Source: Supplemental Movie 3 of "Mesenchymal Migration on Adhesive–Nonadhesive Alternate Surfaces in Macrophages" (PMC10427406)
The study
The authors place freshly isolated peritoneal macrophages (mainly mouse) on glass coated with PEG, which repels proteins and is meant to resist cell adhesion, or on patterns alternating PEG with fibronectin (FN), an adhesive matrix protein. They film how the cells behave on each surface.

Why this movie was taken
It is part of the basic description of cell behaviour on these surfaces, with no drug treatment mentioned. There are four side-by-side panels. Part I, left: a uniform PEG surface (scale bar 5 µm), then a cell on an alternating PEG and FN pattern. Part II, right: two further panels of cells near the border of an FN region; their printed headings are the authors' own labels. Scale bars are 10 µm in the last three panels. Cells are in grey transmitted light (probably DIC). Red is presumably dye-labelled FN, and unlabelled grey areas are PEG. Each panel has its own clock in minutes, starting at 0; the last frame reads 330, 260, 165 and 165 min from left to right. The frame interval is not stated.

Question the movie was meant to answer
How do the shape and position of macrophages change over time on PEG, with and without FN nearby?

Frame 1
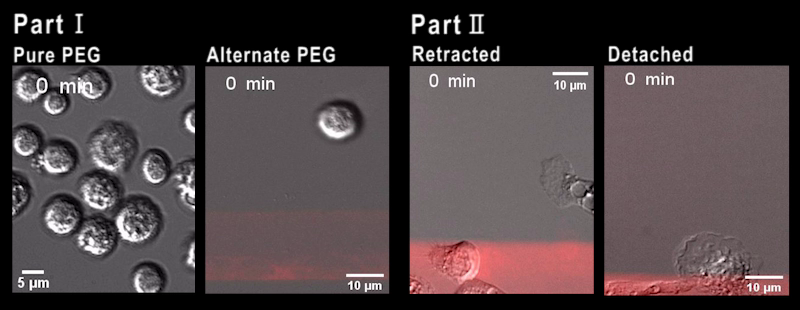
These are peritoneal macrophages, phagocytes that normally patrol the body cavity and settle onto surfaces by gripping them with integrins. On fibronectin, integrin binding is known to anchor the actin cytoskeleton, so that actin polymerisation can push out a flat lamella while myosin pulls against the anchors. PEG holds a layer of water and resists protein adsorption, so it should offer integrins little to bind. The experiment asks whether macrophages can nevertheless spread or move on PEG, and whether nearby fibronectin changes what they do.

The cells start in different states. On uniform PEG they are mostly round, about 10 µm across, with rough, granular surfaces that probably reflect membrane folds held in reserve for spreading. Some touch, and the smaller ones may be lymphocytes, which also live in the peritoneum. On the alternating pattern, a single round cell sits on PEG roughly 20 µm from the fibronectin stripe, with no visible protrusion reaching it.

The border cells are further along: one compact cell lies on fibronectin at its edge, another sends a flat lamella and rounded bodies out over PEG, and a third extends a broad, thin lamella from the fibronectin border over PEG. The second cell is cut off by the edge of the field, so it may still hold fibronectin out of view. Low relief suggests spreading, but one frame cannot show how firmly any cell adheres.

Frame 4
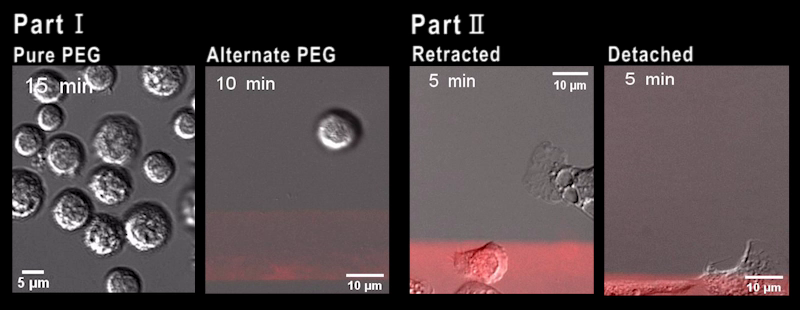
Out on PEG, the flattened cell appears to be crawling: within 5 minutes its thin lamella has advanced about 4–5 µm, and the granular body and rounded bodies have come along behind it. The rounded bodies are therefore attached to the cell or part of it, perhaps vacuoles. Thin-edge advance followed by the body suggests actin-driven migration. The lamella may get some traction on PEG, but most of the cell is out of view, so the push could instead rest on fibronectin contacts behind it.

At the other border, the broad lamella over PEG has collapsed in the same 5 minutes, leaving pointed extensions while the cell draws in along the fibronectin edge. Myosin contraction probably overcame weak contacts on PEG, and the spikes may mark spots still holding. The compact cell on fibronectin has meanwhile moved several micrometres along its stripe.

Cells on uniform PEG stay round and unspread over 15 minutes, shifting only slightly. The lone cell also stays round; its 2–3 µm displacement toward fibronectin could be passive drift.

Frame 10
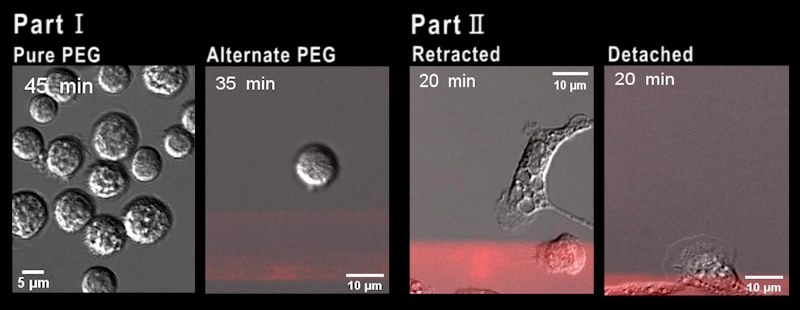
The macrophages near fibronectin keep pushing out and pulling back, while those on uniform PEG stay round through 45 minutes. At one border, a lamella is back over PEG at 10 minutes, gone at 15 and fanned out again at 20. Actin assembly is therefore not the limiting step; PEG contacts probably fail under myosin tension, although this could be more than one cell.

The flattened cell on PEG has turned from forward crawling into a stretched crescent, with thin lamellae at its ends, one toward fibronectin, and a taut trailing strand. Its concave edge suggests contraction between a few holding points. The rounded bodies sit inside the cell, supporting vacuoles. Meanwhile the compact cell on fibronectin has glided about 20 µm along its stripe, broad edge leading.

The lone cell jumped roughly 8–9 µm toward fibronectin between 15 and 20 minutes, then nearly stopped. Without visible spreading, this favours drift or rolling; a small nub facing fibronectin at 35 minutes may be a first protrusion.

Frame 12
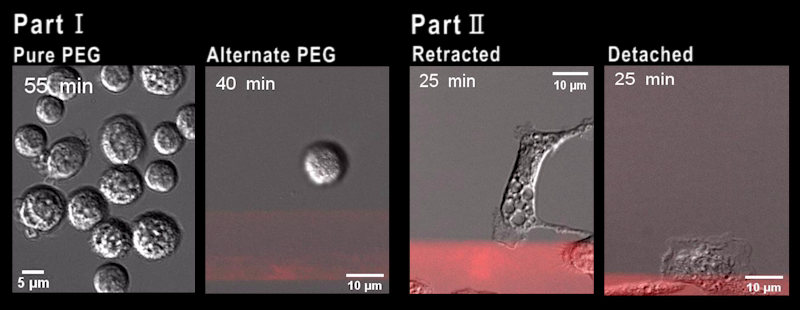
Macrophages near fibronectin are widening their contacts with PEG, and a few on uniform PEG now show early shape change. The crescent cell's leading lamella has advanced about 5 µm in 5 minutes, and its tip now just overlaps the fibronectin edge. Its vacuole-filled body follows while its far end stays put, so the cell stretches, which implies some holding on PEG. New integrin contacts on fibronectin could now give it a firmer grip, though none is visible here.

At the other border, the lamella has broadened sideways to roughly 25 µm instead of reaching farther out, with granular cytoplasm lying flat over PEG. That looks more like whole-cell spreading than a brief ruffle.

On uniform PEG, one cell becomes oval with a ruffled end at 55 minutes, and a neighbour bears small bleb-like lobes. Most stay round, so the surface permits motility without supporting wide spreading so far. The lone cell's nub has gone and it has shifted about 2 µm, mostly parallel to the stripe, weakening the idea of a first protrusion.

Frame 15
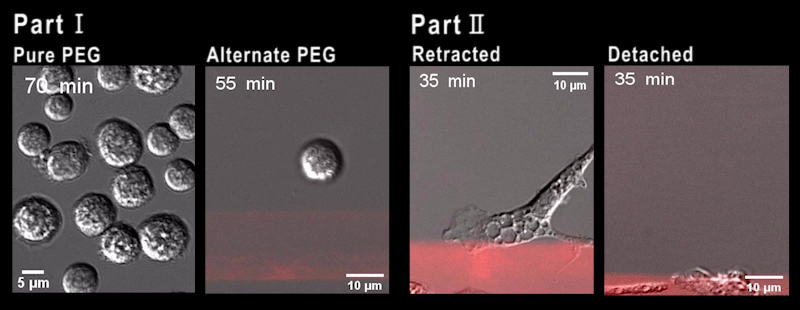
Adhesion now seems to decide which protrusions last. The crescent cell has turned its leading lamella along the fibronectin border, sending its tip about 14 µm sideways in 10 minutes, while the vacuole-filled body swings in behind and its far corner on PEG comes free. Its trailing strand has meanwhile come down to the fibronectin edge, and by 35 minutes thin membrane and a fine fibre from it lie over fibronectin, the fibre reaching about 9 µm in. New integrin contacts there, and along the slightly overlapping lower edge, may be anchoring this turn, but most of the cell still lies over PEG.

At the other border, the broad sheet vanished within 5 minutes, including its granular cytoplasm, so my reading of it as whole-cell spreading overstated its stability. Rough, ruffled folds appear at the border by 35 minutes. Recoil of a weakly attached cell onto fibronectin fits, but the cell could have lifted off and another taken its place.

On uniform PEG, one cell's ruffle unfolds and shrinks back without flattening the cell, and its neighbour loses its lobes. Round cells shift several micrometres in different directions, suggesting loose attachment. The lone cell remains round and nearly stationary.

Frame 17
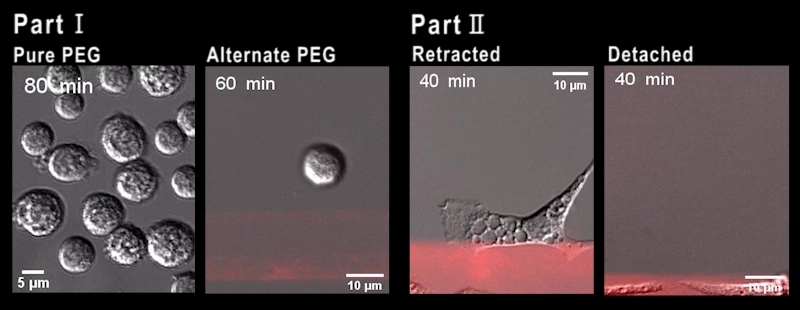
The vacuole-filled macrophage is reorganising its grip along the fibronectin border instead of advancing. Its leading tip gains only about 1 µm in 5 minutes, while the body comes up roughly 4 µm behind it and lies along the border with a thin lip over fibronectin. Under the body's trailing corner, the shortened strand spreads into a thin triangular foot reaching 5–6 µm over fibronectin, the likeliest site of firm integrin adhesion. The lamella itself has lost its small overlap with fibronectin and squared up over PEG, so any anchor there did not last. The stretched rear shortens or swings in, probably under tension.

At the other border the ruffled folds are gone, and only low, flattened cells remain on fibronectin. Respreading after recoil would fit, though the ruffled cell may have left.

On uniform PEG, one cell stays slightly oval, with a ruffled fringe at one end, suggesting polarity without flattening. The small beads at its other end have sat between it and its neighbour since the start, so they are probably debris or shed vesicles and not a new protrusion. Other cells jostle back and forth, and the lone cell remains round.

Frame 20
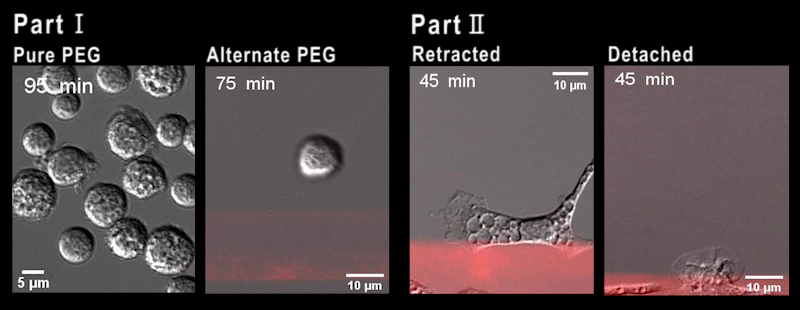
The macrophage at the second border is testing PEG again: within 5 minutes a rounded, thin sheet about 19 µm wide has pushed roughly 7 µm past the fibronectin edge, around a strongly folded centre. Actin assembly is clearly still vigorous there, and fibronectin under the cell's base probably supplies the anchorage, though the low cells seen earlier may not include this one.

The vacuole-filled cell hardly advances. Its squared lamella turns ragged and frilled over PEG while the body stays along the border and the strand remains taut. Upward folding would fit actin pushing an edge that gets little grip, so membrane ruffles instead of moving the cell.

On uniform PEG, the oval cell's fringe folds back and then extends again about 3 µm, and a large neighbour grows a thin one-sided skirt with a small point. Neither body flattens. The lone cell becomes slightly angular but shifts about 3 µm away from fibronectin, which argues against steady attraction toward it.

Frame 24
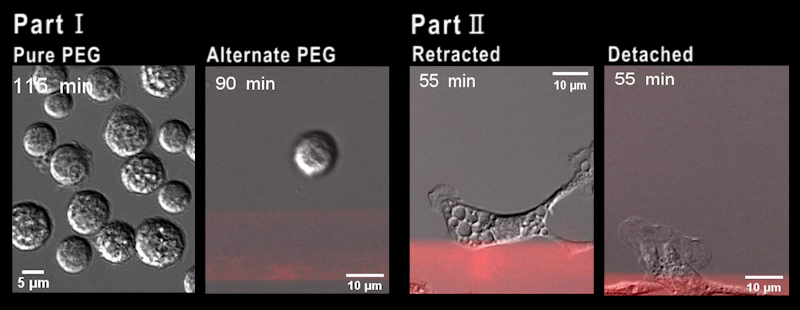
The macrophage at the second border has gone from probing PEG to moving onto it. Its sheet first fanned sideways and reached about 12 µm past the fibronectin edge. The granular body then followed, and by 55 minutes the front is about 16 µm out, with the cell tapering to a narrow base at the border. Actin-driven protrusion followed by contraction of the body would fit, with that base probably still anchored on fibronectin. The folds over PEG suggest weaker grip.

The vacuole-filled cell shifts about 6 µm along the border as its ragged lamella shrinks to a small lobe. The vacuoles fill the space behind it, and a lobed, vacuole-bearing end comes into view along the strand. The cell may be reeling in its rear, although that end could be protruding.

On uniform PEG, the oval cell rounds up but keeps some fringe, its large neighbour's skirt grows and then folds back, and another cell's spike is brief. Actin activity thus continues without lasting spreading. The lone cell stays round, barely moving.

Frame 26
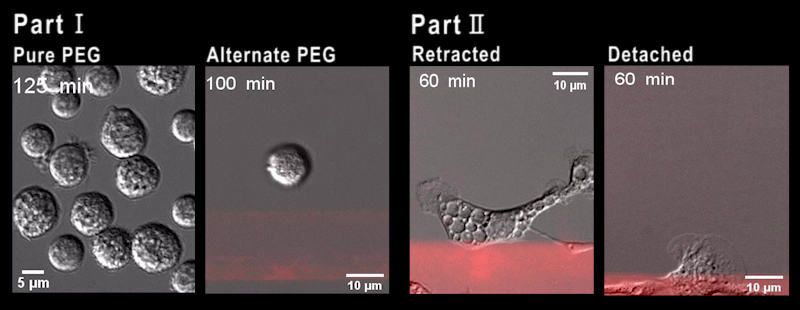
The macrophage at the second border has lost ground on PEG. In 5 minutes its front has gone from about 16 to 11 µm past the fibronectin edge, and its body now lies lower and about 10 µm along the border, as a broad-based fan with a thin rim. Contraction pulling weakly held membrane back toward fibronectin would fit, so the body's move onto PEG was not a lasting commitment.

The vacuole-filled cell's front lobe has reopened into a thin, ruffled sheet over PEG. Behind it, the strand has thickened with small vacuoles and its lobed end has come a few micrometres closer, supporting the reeling-in reading. A thin fibre to a small foot on fibronectin has pulled straight, suggesting a firm anchor there.

On uniform PEG, the large neighbour pushes out a frilled cap and becomes pear-shaped without flattening. The lone cell shifts about 8 µm in 10 minutes, mostly parallel to the stripe; a small nub on its leading side hints at motility, but drift remains possible.

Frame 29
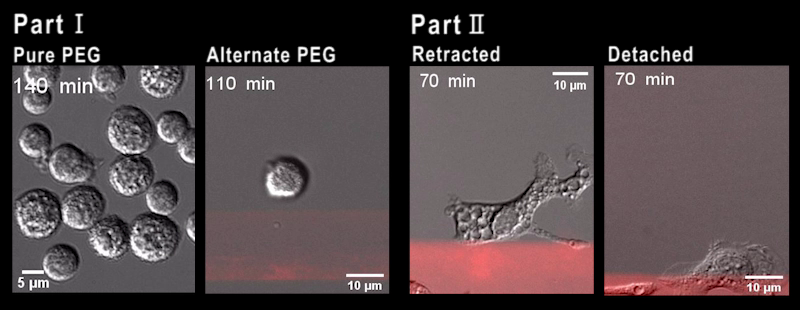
The vacuole-filled macrophage has lost its front. The thin sheet over PEG persists to 65 minutes, then collapses by about 10 µm within 5 minutes, leaving a blunt, frilled edge, while the body stays at the border and the fibre to its fibronectin foot remains taut. Contraction peeling a poorly held front off PEG would fit. New ruffles rise from the former strand, which is now broad and vacuole-bearing, so my reeling-in reading was too simple: that end is also protruding, and polarity may be reversing.

The macrophage at the second border first fans sideways, then shifts its body roughly 10 µm along the border, trailing a tapered tail beside fibronectin. Its front drops to about 9 µm over PEG, consistent with traction mainly from the fibronectin side.

On uniform PEG, the large neighbour's cap folds back and it rounds up. The fringed cell elongates one way, then another within 5 minutes, perhaps pivoting on loose contacts. The lone cell moves away and back, ending about 4 µm nearer fibronectin, without spreading.

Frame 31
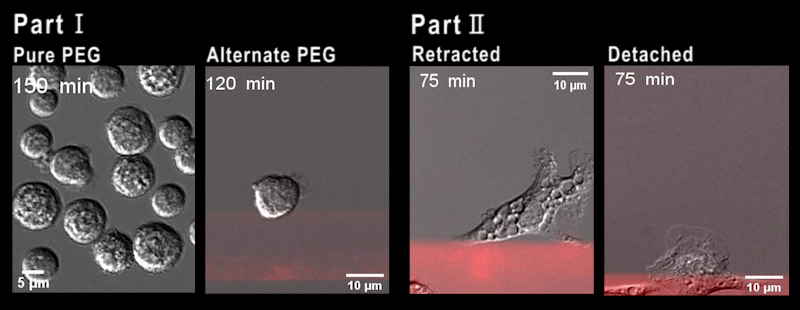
The lone macrophage has reached fibronectin. It shifts about 5 µm toward the stripe in 5 minutes, then stops with its edge overlapping fibronectin by roughly 2 µm and puts out frilled membrane, mainly on its PEG-facing side. Integrins engaging fibronectin could explain the arrest and ruffling, but the approach was made while round and may have been drift.

The vacuole-filled cell now supports polarity reversal. Its old front has shrunk to a thin tail along the border, while the vacuoles and probable nucleus have moved about 6 µm toward the former rear, which broadens and ruffles. Contraction emptying the old front would fit, as the new end protrudes.

The macrophage at the second border reverses too, moving about 10 µm toward what I called its trailing tail, which was more likely an exploratory lamella. A fresh thin sheet reaches about 13 µm over PEG.

On uniform PEG, the fringed cell becomes rounder and touching cells separate, consistent with weak attachment.

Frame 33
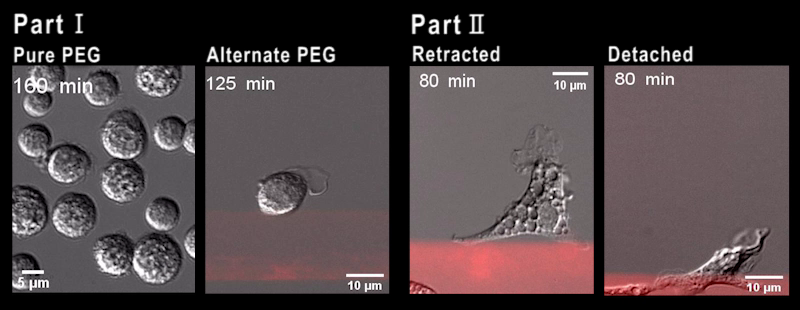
The lone macrophage, now at fibronectin, has made its first clear lamella: a thin, curled sheet reaching about 6 µm from its still-round body over PEG, while the body overlaps the stripe by 1–2 µm. Integrin engagement may have triggered actin polymerisation and provided an anchor, but protrusion away from fibronectin argues against simple attraction.

The vacuole-filled macrophage builds its new front directly out over PEG. Its small frilled peak opens within 5 minutes into a sheet about 13 µm wide, ending some 33 µm from fibronectin, while the other vacuole-bearing end is drawn into the body. My simple polarity reversal toward the former rear was therefore wrong: competing protrusions seem to have given way to one, perhaps through membrane and tension being shared across the cell. A thin tail still holds near the border.

The macrophage at the second border contracts from a flat fan into a thick wedge, reversing about 9 µm along the edge with an upright ruffle at its tip, consistent with weak grip on PEG.

On uniform PEG, cells still jostle without spreading.

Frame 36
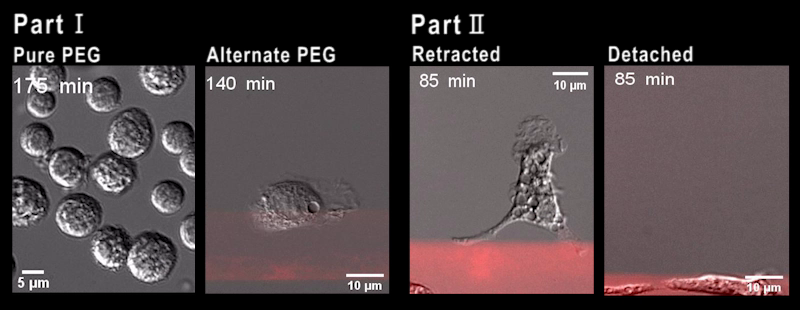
The lone macrophage has finally spread, within minutes of contacting fibronectin. Between 125 and 140 minutes it goes from a 13 µm ball to a low cell about 28 µm long, overlapping the stripe by roughly 5 µm, with one vacuole and a thin lamella straddling the border. Integrins binding fibronectin probably gave actin a firm anchor and let the folded membrane unfold. A focus shift at 130 minutes hides how flattening began.

The vacuole-filled macrophage pulls its body farther onto PEG: its sheet advances only 2–3 µm, while the base lifts into a concave arch between a narrow tail at the border and a thin foot on fibronectin. Contraction against these footholds would fit.

The macrophage at the second border loses its 12 µm wedge within 5 minutes and lies along fibronectin, as expected if PEG contacts failed and fibronectin contacts held.

On uniform PEG, cells shift 2–3 µm and show small fringes but stay round, so protrusive activity alone does not produce spreading.

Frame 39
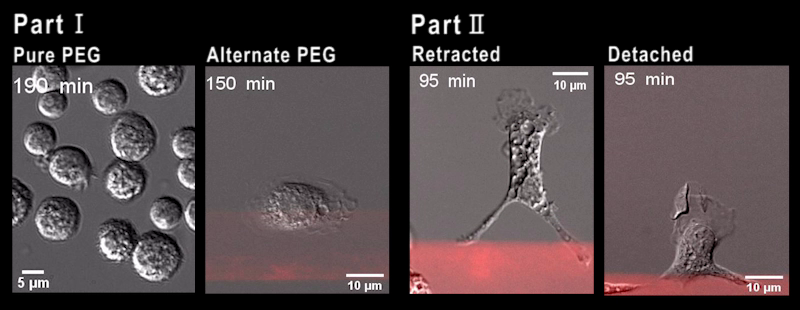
The vacuole-filled macrophage is now stretched between a protruding front on PEG and two feet at fibronectin. In 10 minutes its frilled sheet advances about 7 µm, to some 43 µm from the border, and the body follows. The concave base rises to about 12 µm out as the trailing attachments draw into straight legs. This fits myosin pulling against integrin anchors, while the front gets enough traction on PEG to resist.

The macrophage at the second border returns to PEG within 5 minutes, then carries its granular body out behind a sheet reaching about 25 µm, its farthest excursion yet. Spread feet remain on fibronectin; the sharp crease in the sheet suggests membrane folding up where grip is poor.

The formerly lone macrophage stays spread across the border, with only a brief protrusion onto fibronectin, so its flattening is more durable than the PEG lamellae.

On uniform PEG, one cell unfurls a spiky fringe of 2–3 µm, probably filopodia and ruffles, yet its body stays round.

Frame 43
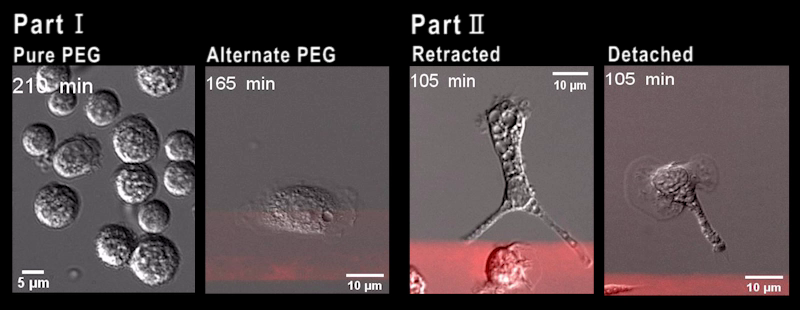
The macrophage at the second border has pulled free of fibronectin and now lies entirely over PEG. By 100 minutes its body has moved out into a strand, with the front about 32 µm from the border and a tail still on fibronectin. By 105 minutes the tail tip has let go and sits roughly 6 µm out, while a lamella some 25 µm wide fans around the body. Myosin probably pulled off the rear as the front held, so PEG must give some traction, and my view that fibronectin contacts outlast PEG contacts was too general.

The vacuole-filled macrophage takes the opposite turn. Its front sheet broadens and reaches its farthest point yet, about 45 µm out, at 100 minutes, then shrinks to a small fringe as the body narrows and the arch slips about 3 µm back toward fibronectin, where both feet still hold. This could be the start of retraction. Another ruffled cell crawls in beneath the legs.

The formerly lone macrophage stays flat, about 30 µm long, across the border. Without fibronectin, fringes re-form but bodies stay round.

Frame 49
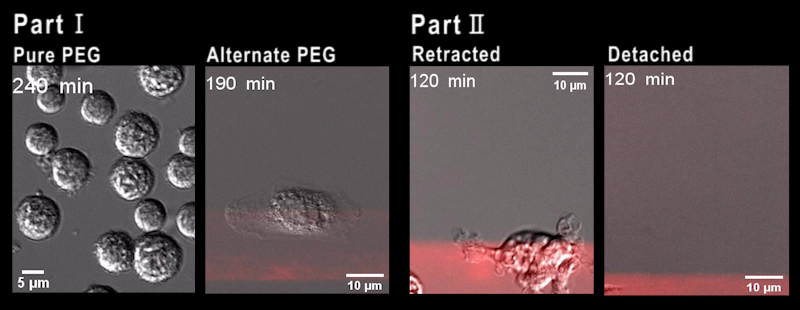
Both cells that ventured onto PEG have now failed to stay there, in opposite ways. The vacuole-filled macrophage recoils within 5 minutes: its front, about 40 µm out, is gone, and a compact body sits astride the border with its two feet splayed along fibronectin. Myosin tension, and perhaps membrane elasticity, probably peeled the front off PEG while integrin anchors held. Its ends later fray into ruffles or blebs, merging visually with the cell below.

The second macrophage, with no visible fibronectin anchor left, crumples and shifts sideways to the edge of the field by 110 minutes, becomes a compact, raised body with a loose fringe about 41 µm out by 115, and is gone from view at 120. Its tail release was therefore less a step toward migration than a prelude to detachment; the final displacement was probably drift.

The formerly lone macrophage stays flat and lengthens to about 36 µm along the border, its vacuole still visible beside the granular body. On uniform PEG, cells still grow short, spiky fringes and shift up to about 5 µm, but remain round.

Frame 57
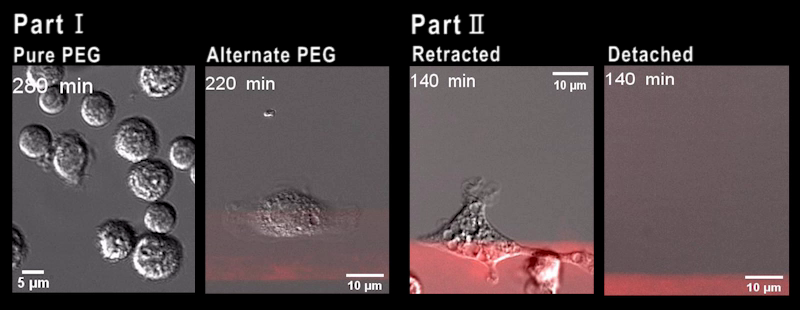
Recoil has not ended the vacuole-filled macrophage's excursions, so calling it a failure to stay on PEG was premature: it was one turn in a repeating cycle. By 125 minutes a thin, frilled sheet opens over PEG from its foot along the border. At 130 minutes the body lies flattened along fibronectin behind it, with the sheet about 13 µm out. By 140 minutes the vacuoles have moved onto PEG behind a narrow, ruffled front some 18 µm out. Concave sides taper to feet along fibronectin, which fits actin pushing the front while myosin pulls against integrin anchors. A rounded cell beside it, probably the one that crawled in beneath, sits raised on the PEG side of the border at 130 minutes and is back on fibronectin by 140, so it too returns from PEG.

The formerly lone macrophage remains flat across the border, consistent with durable fibronectin anchorage. No cell returns to the site of detachment.

On uniform PEG, the fringed cell abruptly becomes pear-shaped, about 13 by 8 µm, at 280 minutes. It can polarise without fibronectin, but shows no broad lamella.

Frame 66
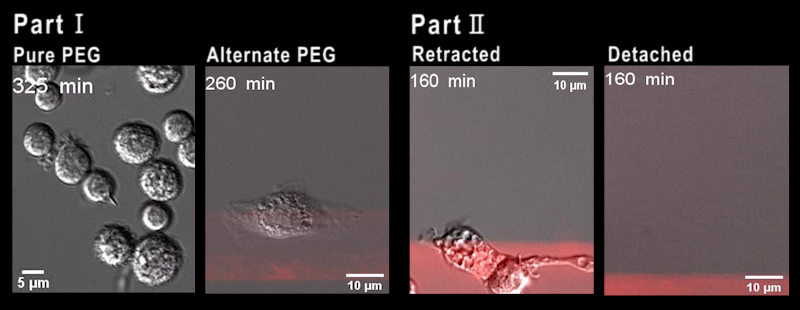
The vacuole-filled macrophage completes a second reach-and-recoil cycle. Its front extends from about 22 µm beyond fibronectin at 145 minutes to 31 µm at 150, ending in a thin, frilled sheet on a narrow, vacuole-packed stalk. It stalls there through 155 minutes, then within 5 minutes the whole cell snaps back to a compact body at the border, no more than about 5 µm over PEG. Slow advance and abrupt recoil fit tension building against integrin anchors until the PEG contacts peel. The body now presses against its neighbour, so their spiky processes cannot be assigned with certainty.

On uniform PEG, a small round cell, possibly a lymphocyte, goes out of focus at 295–305 minutes, apparently lifting off, and resettles against the fringed cell's other side, about 18 µm away. The two cells touch on the way, so contact may have guided its drift. It is briefly angular at 310 minutes, then puts out short spikes that come and go, one about 3 µm long at 325. The fringed cell loses the point of its pear shape within 15 minutes but stays mildly oval, with a ruffled cap.

The macrophage spread across the other border stays flat, only extending and withdrawing its thin ends. The detachment site remains empty.

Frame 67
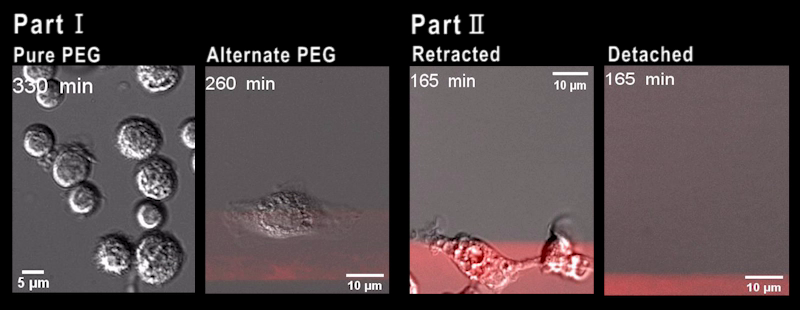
Fibronectin now holds both cells at the first border. Five minutes after its recoil, the vacuole-filled macrophage lies flatter and a few micrometres deeper onto fibronectin, with only frayed membrane over PEG, so no third reach has begun. Its neighbour has probably crawled about 16 µm along the long process seen before, since a compact body now sits there, joined to the vacuole-filled cell by a thin strand. That strand may be the neighbour's trailing tail, though another cell entering the field cannot be excluded. This body raises a narrow, hooked ruffle about 8 µm over PEG, as expected if actin pushes membrane where grip is poor.

On uniform PEG, the small cell's spike is gone within 5 minutes, and the fringed cell's ruffle reorganises into a spiky, one-sided fringe. After 330 minutes the bodies are still round: these cells remain active, but without fibronectin they never spread lastingly. The detachment site stays empty, and the other border cell's clock has stopped at 260 minutes, still spread.

